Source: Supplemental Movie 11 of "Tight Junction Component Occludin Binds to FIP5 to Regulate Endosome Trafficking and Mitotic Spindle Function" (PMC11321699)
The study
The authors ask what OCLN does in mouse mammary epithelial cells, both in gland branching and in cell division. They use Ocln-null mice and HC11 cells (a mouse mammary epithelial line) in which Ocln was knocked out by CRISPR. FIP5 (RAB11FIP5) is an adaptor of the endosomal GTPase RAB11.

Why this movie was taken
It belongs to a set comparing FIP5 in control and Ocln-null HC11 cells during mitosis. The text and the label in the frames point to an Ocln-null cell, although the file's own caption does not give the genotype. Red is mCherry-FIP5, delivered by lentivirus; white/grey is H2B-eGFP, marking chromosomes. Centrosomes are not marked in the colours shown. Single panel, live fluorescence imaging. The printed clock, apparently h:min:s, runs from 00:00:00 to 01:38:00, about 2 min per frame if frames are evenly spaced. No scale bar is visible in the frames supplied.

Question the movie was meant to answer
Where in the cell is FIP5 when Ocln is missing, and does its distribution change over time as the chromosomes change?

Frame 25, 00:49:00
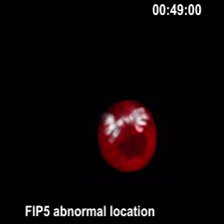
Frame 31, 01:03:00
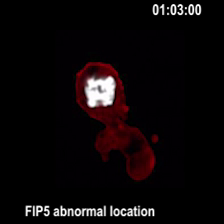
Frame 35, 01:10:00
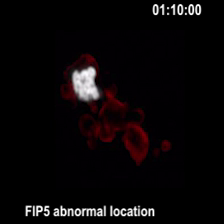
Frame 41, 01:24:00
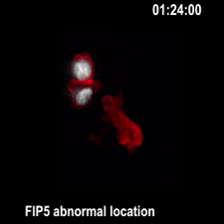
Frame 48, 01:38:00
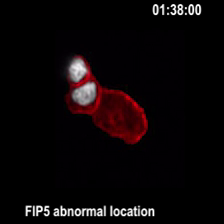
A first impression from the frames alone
Two successive partitions: the cell first splits off chromatin-free cytoplasm, then divides the chromatin. Seen: a neck separates chromatin-free cytoplasm at 63 min while all visible H2B is one block. By 77 min a second, FIP5-lined boundary lies between two chromatin masses, and at 98 min three bounded compartments remain. Established: anaphase normally places one furrow between the chromosome sets. Inference: the first constriction may be an ectopic polar furrow or a cortical instability beside the spindle. The ordinary midzone furrow would then form inside the ejected lobe, making two small nucleated daughters and a large anucleate body. This orders events more specifically than simple failed segregation would. Occludin loss cannot be named as the cause from one cell.

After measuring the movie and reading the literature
Empty cytoplasm bulges off before chromosomes divide
In one dividing mouse mammary cell thought to lack occludin, a large DNA-free bulge is pinched at its base while the DNA still looks like one block, and the DNA then becomes two masses with a boundary between them, but the movie does not show that either pinch had closed, and the paper's own figures show the same outcome.

The tests that would decide this cannot be run here: no z-stack, tubulin, furrow or membrane marker exists for this cell. So two completed partitions are not shown.

When an animal cell divides, one furrow normally forms between the separating chromosome sets. The first reader saw two partitions: cytoplasm without chromatin split off, then the chromatin divided.

The pixels support the order of appearance. The file holds 15 distinct images, 7 minutes apart. Chromatin sits 0.35-0.45 cell radii off-centre from 28 to 56 minutes, before any neck. At 63 minutes all visible H2B is one component at every threshold, above a chromatin-free lobe. The neck is 20 pixels wide against 46-49 on either side, and FIP5 signal runs through it at thresholds 20 and 35, though it breaks at 60. The expelled part becomes a string of blebs. It is separate at 84 minutes at every threshold tried, then joins or abuts the nucleated part again at 91 and 98 minutes. From 77 minutes two H2B masses face each other across a FIP5-lined gap, but H2B joins them at 91 minutes at lower thresholds.

Of five Ocln-null cells followed, two show chromatin-free lobes before visible chromatin division: this one and Movie 4. In Movie 4 chromatin enters some lobes, and thresholding separates it only at 2:20, later than the eye suggests. Two cells end with two nuclei and a body without visible H2B: this one and Movie 3, whose order cannot be read. Only this cell shows both. Movie 10's cells and Movie 2 show neither. The Fip5-knockdown cell in Movie 9 also blebs around undivided chromatin, so blebbing is not special to occludin loss.

The best explanation is abnormal mitotic exit with off-centre chromatin and a blebbing, constricting cortex on the far side. Mechanism and cause are untested. Short astral microtubules, which the paper measures, could favour it, since astral microtubules normally reduce polar actin in anaphase. A true monopolar-type furrow is possible. The main rival is that sister chromatin sets overlapped in depth at 63-70 minutes: H2B signal varies 2.5-fold and the paper reports tilted spindles.

The paper already shows most of this. Fig 7C appears to be this cell, with a broader waist at 9 minutes; Fig 3D shows two nucleated bodies and one without H2B; Fig 3F counts abnormal cytokinesis. Only the sequence is undescribed in what I read. Supplementary figure pages were not viewed. Deciding it needs z-stacks every 30-60 seconds with tubulin, RhoA or anillin and a membrane marker, in control, null and rescued cells.

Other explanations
1. Projection or plane effect (about 22%): sister chromatin sets overlapped in z at 63-70 min and one normally placed furrow already existed. For: H2B signal changes 2.5-fold and the 63-min block is the brightest, with 281 near-saturated pixels; its area (828 px) is close to the final two together (416 + 340); the paper measures tilted spindles (Fig 3J, K). Against: the chromatin-free neck would remain, and Movie 4 shows lobes round one mass, by eye.
2. True ectopic or monopolar-type furrow, then a second furrow, as the first reader proposed (about 10%). For: persistent asymmetry and three final outlines; separation at 84 min at every threshold tried. Against: continuous signal in the neck at 63 min, blebs at 70-77 min, contact again later. Needed test, tubulin with RhoA or anillin, cannot be run.
3. Blebbing of a dying cell (about 5%). For: fragmentation at 70-77 min. Against: nuclei look smooth and the lobe re-rounds by 98 min; later death cannot be excluded.
4. Splice or unrelated neighbour (about 3%). Against: Fig 7C appears to show the same cell in four panels.

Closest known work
PMC11321699 (source; passages and figures opened) is the nearest: same cell and same defect class shown. What is left is only the order of lobe and chromatin division, seen in 2 of 5 null cells.
PMC3672163 (passages opened): drug-induced monopolar cytokinesis in HeLa cells, cortex polarises and furrows without a spindle midzone. Same: furrowing with an asymmetric spindle. Differs: drug-induced; no second chromatin division in the passages read.
PMC8065111 (passages opened): astral microtubules lead to local loss of gamma-actin at anaphase poles; unequal pressure destabilises the furrow; DIAPH1 loss increases anaphase blebbing. Same: cortical instability at exit. Differs: no occludin, no anucleate body in the passages read.
PMC3382600 (word search only, no match): title and abstract concern asymmetric and multi-daughter division under confinement.
PMC4544045 and PMC8490981 (not opened; abstract starts only): two furrow-positioning pathways in fly neuroblasts; polar actomyosin loss independent of the ring.

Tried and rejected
Splice of different cells: judged unlikely, Fig 7C appears to show the same cell. Dense sampling: rejected, 15 distinct images. Completed first split at 63 min: not supported, continuous at thresholds 20 and 35, though broken at 60. Stable three compartments from 77 min: rejected, connections and lobe number change with image and threshold. Chromatin in the large lobe in the planes shown: none found, while the same measure finds the nuclei. Order of nuclear division in Movie 3: untestable, H2B drops out of focus. Division time in Movie 4: thresholding finds one component until 2:13 and two at 2:20, later than the eye judges. My first draft counted Movie 3 as showing the order; withdrawn. Literature: 7 searches found no paper describing this order in occludin-deficient cells, weak evidence because they match titles and abstracts only.

